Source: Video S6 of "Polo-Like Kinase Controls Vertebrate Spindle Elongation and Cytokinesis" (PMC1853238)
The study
The authors add small-molecule inhibitors of the kinase Plk1 (polo-like kinase 1) to cultured vertebrate cells at anaphase onset, and use timelapse microscopy to test what Plk1 does in the later part of cell division, comparing treated with untreated cells.

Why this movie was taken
It appears to be the untreated reference for a matching movie of an inhibitor-treated cell; its caption names no drug. It shows a living PtK2 cell (kangaroo rat line) stably expressing GFP-alpha-tubulin, which labels microtubules, including those of the mitotic spindle. The same cell is shown twice, side by side: GFP-tubulin fluorescence on the left (white on black) and differential interference contrast (DIC) on the right, which shows the cell outline and the unlabelled chromosomes. Imaged at 37°C with a 100x objective on a spinning disc confocal system. 79 frames; frame interval and scale are not stated, and no clock or scale bar is visible in the frames supplied.

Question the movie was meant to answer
In a dividing cell without inhibitor, how do the spindle, the chromosomes and the cell outline change over time, if at all?

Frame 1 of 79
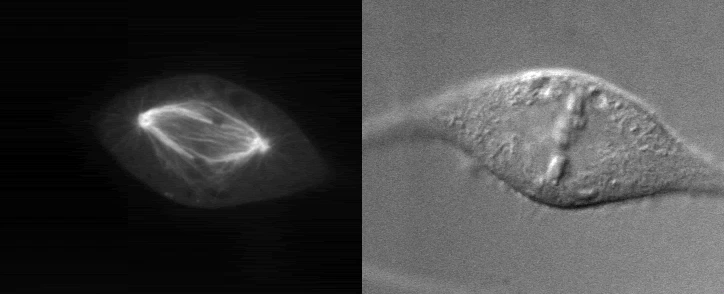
This PtK2 cell is in metaphase, with its duplicated chromosomes held between two spindle poles and not yet visibly separated. GFP-tubulin is concentrated at two focused poles, where centrosomes nucleate microtubules. Thick bundles, most likely kinetochore fibres, run inward from the poles, and some stop just short of the midzone, where DIC shows the chromosomes lined up as a narrow plate across the spindle. Only sparse, faint astral microtubules reach toward the cortex, and the diffuse cytoplasmic signal is probably mostly unpolymerised tubulin. The cell remains elongated, with tapering ends and no furrow, as is common in PtK2 cells, which round up little in mitosis.

Normally, once every kinetochore is attached, the anaphase-promoting complex triggers cohesin cleavage. Sister chromatids then move poleward, the poles separate, and antiparallel microtubules bundle into a central spindle. Signals from these microtubules activate RhoA at the equatorial cortex, where actin and myosin II build the contractile ring.

Plk1 is also needed earlier, for centrosome maturation and bipolar spindle assembly, so the study adds inhibitors only at anaphase onset to isolate its later role. This apparently untreated cell sets the reference for how spindle reorganisation, chromosome segregation and furrowing are normally coupled.

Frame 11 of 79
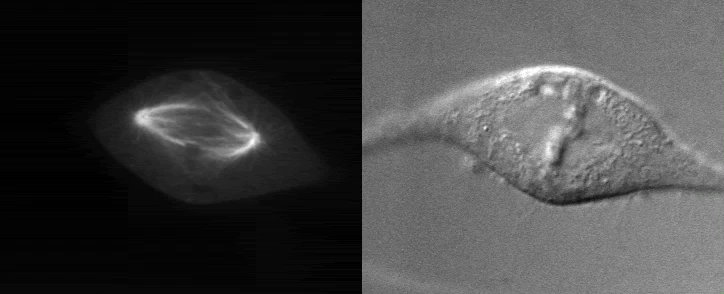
The cell is still in metaphase: the spindle holds its chromosomes under balanced tension while its microtubules keep remodelling. Pole-to-pole distance stays nearly constant, and DIC shows no two separating chromatid sets. The plate instead bends, breaks up and straightens, and now looks shorter and more slanted. Individual chromosomes are probably oscillating as sister kinetochore fibres alternately grow and shorten, as is well known in PtK cells, although tilting through the focal plane could contribute.

Several thick bundles stop at dark gaps near the midzone, where chromosome bodies probably exclude tubulin; this supports their identity as kinetochore fibres. The finer microtubules flanking the spindle change arrangement and are now sparser and softer on one side. Turnover or a shift in focus could explain that. Each frame appears to be displayed relative to its own brightest point, so the overall dimming shows neither bleaching nor net disassembly.

The cortex keeps its outline without a furrow. A steady spindle with unseparated chromosomes suggests that cohesin cleavage has not yet been triggered, though the movie does not report the checkpoint directly.

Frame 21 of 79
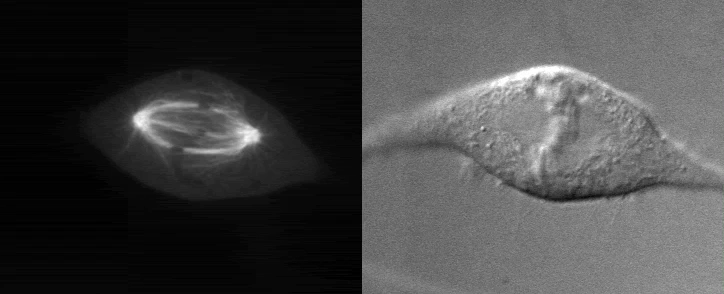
The cell remains in metaphase, and its bioriented chromosomes now show directly how they are held. Along both spindle margins, thick kinetochore fibres from opposite poles end across a short dark gap where a chromosome probably excludes tubulin. Such paired ends are expected when sister kinetochores, still joined by cohesin, are pulled from opposite sides.

The gap on the upper margin moves toward the right-hand pole late in the interval as the fibre behind it lengthens and the one ahead shortens. Over the same last frames the lower gap moves the other way, toward the left-hand pole. This fits out-of-step oscillation driven by coordinated growth and shrinkage at the kinetochores, although different fibres could be entering focus. In DIC the plate straightens, then bends into a matching S-shape.

Pole spacing hardly changes, and neither a second chromatid mass nor a furrow appears, so anaphase has not visibly begun. The fine microtubules regain contrast against the cytoplasm by the middle of the interval, which suggests that their earlier thinning owed more to focus than to lasting disassembly.

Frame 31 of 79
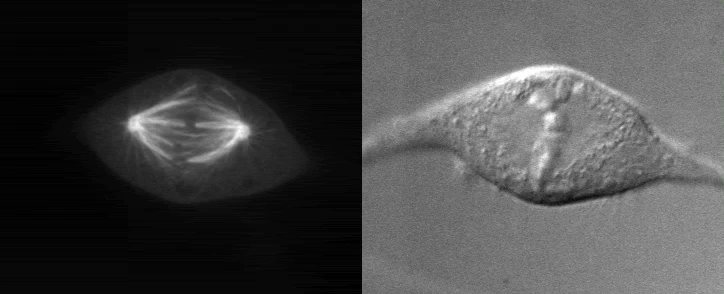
The cell is still in metaphase, and its chromosomes are lining up more evenly midway between the poles. The chromosome on the lower spindle margin, which sat nearer the left-hand pole, moves toward the equator as its left-hand kinetochore fibre lengthens and the right-hand one shortens. Most of this shift comes early, after which it hovers near the middle. That fits coordinated sister kinetochores, with one fibre growing as the other shrinks. The gaps between paired fibre ends stay short, so cohesin probably still holds the sisters together.

A strip that excludes tubulin trails outward from the lower gap, probably a chromosome arm lying outside the spindle while its kinetochore stays attached at the margin. In DIC the S-bend straightens into a more compact plate, although chromosome material still splays at its upper end.

The spindle turns slightly and becomes more diamond-shaped, with poles marginally closer; rotation or a change in focus could contribute. Without pole separation, chromatid separation or a furrow, anaphase has not visibly begun.

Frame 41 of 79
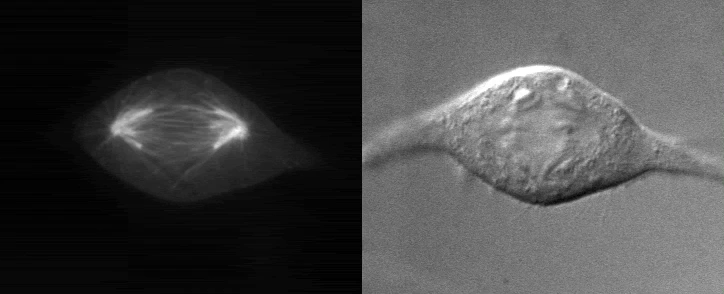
The cell has entered anaphase, and its sister chromatids are moving apart. The plate is still single at frame 34; just after frame 36 the gap between the lower paired fibres starts to widen steadily, and by frame 38 DIC shows two chromatid sets. Such near-synchronous splitting implies that separase has cleaved cohesin after APC/C activation, though neither is labelled.

Kinetochore fibres then shorten to roughly 60% of their length while staying attached to the poles (anaphase A). They probably depolymerise mostly at the kinetochores: in PtK1 cells, loss of tubulin at the poles accounts for only about one-sixth of early poleward movement (PMC5372008). The poles, nearly fixed until now, also move apart by about 10%, mostly after the chromatids split (anaphase B). Sliding of antiparallel microtubules and pulling on asters could both contribute.

Fine microtubules now span the space between the chromatids, an early central spindle without a compact midzone bundle. Long microtubules from both poles also converge toward the lower equatorial cortex. They could help position the furrow, but the cortex has not yet ingressed.

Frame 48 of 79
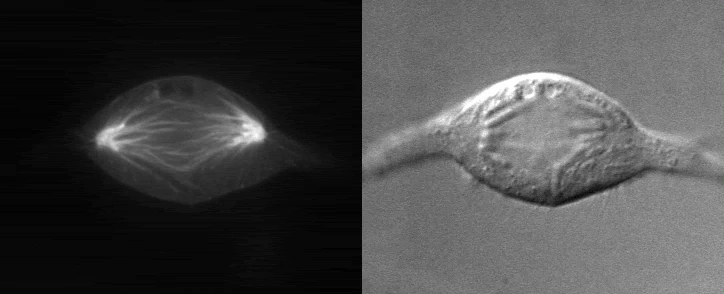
The cell now separates its chromatids mainly by anaphase B, while anaphase A is still finishing: the spindle elongates, and most kinetochore fibres keep shortening within it. The poles separate by roughly another quarter, slightly faster toward the end. The clearest fibres lose about 40% of their remaining length, although one on the right hardly shortens, and they become harder to tell apart from other microtubules near the poles.

Microtubules from both poles fill the space between the chromatids and increasingly interdigitate, some bowing toward the lower equator. Antiparallel overlaps there are probably being crosslinked by PRC1 and slid by kinesins, while dynein at the cortex may pull on the asters; neither force is resolved here. No compact midzone bundle has formed.

DIC shows the chromatid arms trailing toward the equator, as expected when kinetochores lead. Below the spindle, converging strips that exclude tubulin, one matching a long arm in DIC, suggest that a long pair of sisters still has its arm ends near the lower equatorial cortex.

The cell becomes slightly shallower across its equator, mostly from above, but without an indentation; this could be early contraction or a shape change accompanying elongation.

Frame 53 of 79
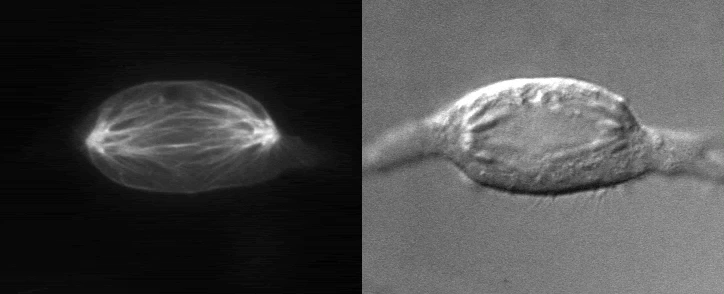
The cell is moving from late anaphase toward cytokinesis: its spindle keeps elongating while its equator begins to change shape. The poles separate by roughly another 15%, and the chromatid sets now sit close to them, with tubulin-excluding gaps crowded beside the asters. Between frames 48 and 52 the long trailing arm swings away from the lower cortex and comes to lie along the spindle margin, attached to the right-hand set. It is fainter but still traceable in DIC at frame 53, with its tip still at the equator. The arm is therefore being drawn into line with the spindle but has not yet cleared the future cleavage plane.

Microtubules now extend farther from the poles, some curving along the upper cortex, as expected when falling Cdk1 activity favours longer, more stable microtubules. Between the chromatids, filaments gather into straighter bundles, one brightening across the midzone by frame 53, probably through antiparallel crosslinking.

The cell becomes about 12% shallower across its equator as the upper cortex flattens and the lower point rounds off. Early RhoA-driven actomyosin contraction could explain this, but spindle elongation and withdrawal of the arm from the cortex may contribute; no indented furrow is visible yet.

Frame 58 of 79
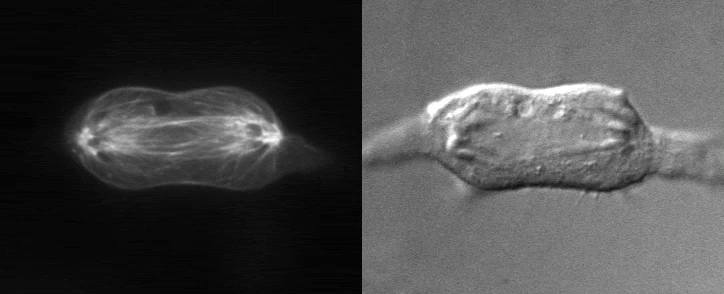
The cell has begun cytokinesis: an equatorial furrow now indents its cortex while anaphase B slows. The upper cortex flattens first, turns inward around frame 56 and deepens through 58; the lower cortex follows with a shallower concavity. Equatorial depth falls by about one-fifth while the flanks stay broad, so this is local constriction rather than general thinning. That makes early contraction a likelier explanation for the previous flattening, though it does not prove it.

The furrow forms midway between the poles, above the microtubule overlap. In human cells, Plk1 phosphorylates the centralspindlin subunit HsCyk-4 at the midzone, letting it recruit Ect2 and so activate RhoA and actomyosin at the equator (PMC2680334). None of these is labelled here.

The poles separate by only about another 6–7%, carrying compact chromatid sets with them. The long arm's tip, still at the equator until about frame 55, lies within the right half by frame 58, so it clears the cleavage plane as the furrow appears. Between the sets, microtubules gather into brighter, straighter bundles, probably crosslinked antiparallel overlaps, but remain a broad array rather than a midbody. The tubulin-free patch beneath the upper furrow matches a rounded body in DIC, probably a vacuole rather than a lagging chromosome.

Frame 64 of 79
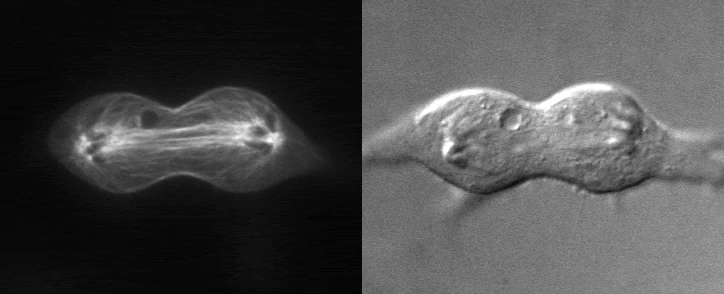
The cell is now devoting itself to cleavage: its furrow deepens steadily from both sides, while spindle elongation has nearly stopped. Equatorial depth falls by about 30%, and the lower cortex, shallow before, now curves in clearly. The poles stay almost the same distance apart, so elongating the spindle cannot explain this narrowing, which supports local contraction, presumably by an actomyosin ring.

Between the chromatid sets, the midzone microtubules draw into a tighter, straighter array. Crosslinking of antiparallel overlaps probably contributes, and the incoming cortex may begin to crowd them; a compact midbody has not formed.

As the equator narrows, the daughter halves round out and tubulin-containing cytoplasm extends beyond both poles, its shoulder smoothing on the left. Contraction may be pushing cytoplasm poleward, with polar relaxation or early respreading also possible. The vacuole shifts into the left half, clear of the furrow, which supports its identification. The chromatid sets remain compact beside the asters, with no recognisable nuclei yet.

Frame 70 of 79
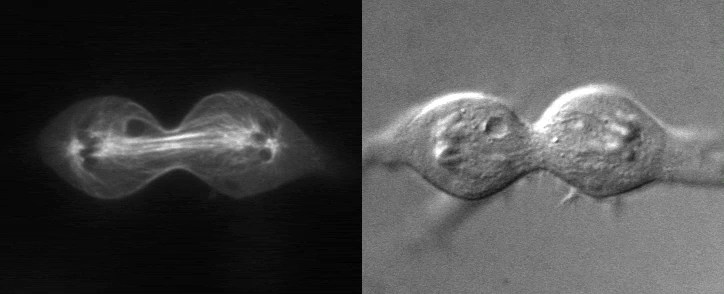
The furrow keeps closing at a steady pace: equatorial depth falls by about 40% while pole spacing hardly changes. This strengthens the case that local contraction, presumably by actomyosin, drives the narrowing. Ingression is lopsided, with the upper cortex covering roughly three-quarters of the distance. By frame 70 it reaches the edge of the midzone bundle, while the lower cortex is still separated from it by cytoplasm. Uneven ring contraction or stronger adhesion along one side could explain this.

The central spindle is compacted as the equator narrows. Its separate bundles draw together and stay bright beneath the furrow, while finer microtubules below them become less distinct. The cortex is probably now pressing the antiparallel bundles together, but they remain a broad band rather than a midbody.

The daughter halves round up further, and thin projections below the right half, near the furrow, become more obvious, perhaps retraction fibres or filopodia. The chromatid sets remain near the poles, clear of the cleavage plane, without recognisable nuclei.

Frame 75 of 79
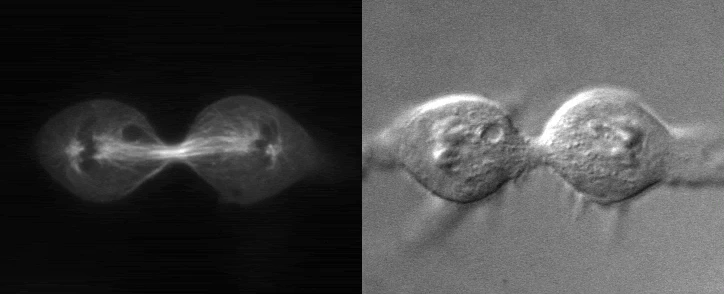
The furrow has closed from both sides onto the central spindle, leaving the daughters joined by a narrow neck. Equatorial depth falls by about another 60% while the poles hardly move. The upper cortex still travels about twice as far as the lower, but by frames 73–75 the lower cortex has crossed the remaining cytoplasm and almost reaches the microtubules.

The ring, presumably actomyosin, now reshapes the midzone directly. The upper furrow pushes the once nearly straight bundles downward into a shallow bend, and at the neck they merge into one short, bright bundle that fans out on either side. Compression packs more tubulin into a smaller area, which probably explains the brightening better than new polymer. This is a midbody precursor: no tubulin-dark gap, like that often seen in mature midbodies, is resolved, and the daughters remain connected.

Peripheral microtubules become less distinct, through either turnover or focus. Cortex beside the neck roughens in DIC, perhaps with small protrusions. The chromatid sets remain compact near the poles, without clear nuclei.

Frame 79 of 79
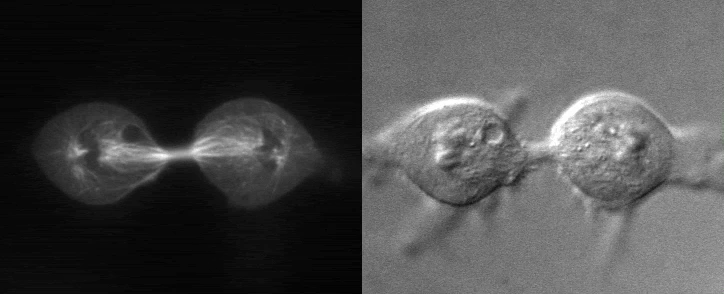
Furrowing is essentially finished, and the daughters now draw out the neck into a slender intercellular bridge. It changes from a short pinch into a thin, nearly parallel-sided tube while pole spacing changes little, so its lengthening comes mainly from the daughter cortices rounding away on either side, most clearly in the right cell, rather than from renewed anaphase B.

The compressed central-spindle microtubules fill this bridge and fan out at both ends. By frames 78–79 tubulin is dimmer in its middle than at its flanks. This could be a midbody forming as dense protein packs around the overlap, but the bridge also looks blurred, so defocus could explain it.

Projections from both daughters lengthen, perhaps early respreading. On the right, the tubulin-excluding chromatin area broadens and the aster spreads behind it; decondensation or rotation are possible, but no clear nucleus is seen.

Tubulin still spans the bridge, so abscission is not shown. This apparently untreated cell thus couples segregation to furrowing and near-complete ingression, the reference for Plk1 inhibition.

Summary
This PtK2 cell segregates its chromosomes and then cleaves between them. Times are frame numbers, as the interval is unstated. Through about frame 34 the cell is in metaphase: paired kinetochore fibres hold chromosomes at a bending plate, some shifting as one fibre lengthens and its partner shortens. Around frames 36–38 sister chromatids split, implying cohesin cleavage. Kinetochore fibres shorten to about 60% of their length by frame 41 (anaphase A), while the poles begin separating, and most keep shortening through frame 48 as anaphase B takes over. Pole separation is fastest between about frames 43 and 53, slows as the furrow appears, and by frame 64 pole spacing is roughly 1.7 times that at frame 31. Microtubules fill the space between the chromatids and gather into bundles, probably crosslinked antiparallel overlaps. The equatorial cortex flattens by frame 53, indents around frame 56 and ingresses through frame 75, presumably through actomyosin contraction. The furrow compresses the central spindle into one bundle, and by frame 79 a slender, tubulin-filled bridge joins two rounded daughters. Abscission is not seen.

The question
The movie answers clearly for this cell. The spindle changes from a steady bipolar metaphase structure (frames 1–34) to an elongating anaphase spindle, then a bundled midzone (53–64) and a compact bridge (75–79). The chromosomes go from one plate to two sets (36–41) that stay near the poles. The outline flattens (53), furrows at the equator (56–58), constricts (64–75) and becomes two daughters joined by a bridge (79).

As a reference for Plk1 inhibition it is partial: it shows one apparently untreated cell without a timescale, and no labelled Plk1, RhoA or actomyosin. The paper's DIC-only movie of an untreated PtK2 cell shows this same cell, so it is not a second example. The movie cannot show what Plk1 contributes, or whether the bridge is later cut.

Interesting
First, furrowing is lopsided: the upper cortex indents first and travels farther (frames 56–75), bending the midzone bundles downward. The ring may contract unevenly, or adhesion may restrain the lower side. The asymmetry is clear, its cause uncertain. Imaging labelled myosin II and RhoA activity on patterned adhesive substrates could separate these.

Second, a long chromosome arm trails near the lower equatorial cortex, swings up against the spindle by about frame 52, but keeps its tip at the equator until about frame 55. It clears the plane by frame 58, just as the furrow indents. Fly neuroblasts clear trailing chromatids by prolonging cell elongation (PMC5569077); whether this cell adjusts to its arm is a guess. I am moderately sure of the arm's path, but one cell cannot show a link. Fluorescent histone, with arms lengthened by chromosome fusion, could test it.

Third, pole separation slows after about frame 53 and nearly stops by about frame 60, while the furrow still deepens. Midzone crosslinking may be braking sliding, or cortical pulling may decline. The timing is clear, the mechanism a guess. Laser-cutting the midzone at this stage would help: renewed separation would favour a brake.

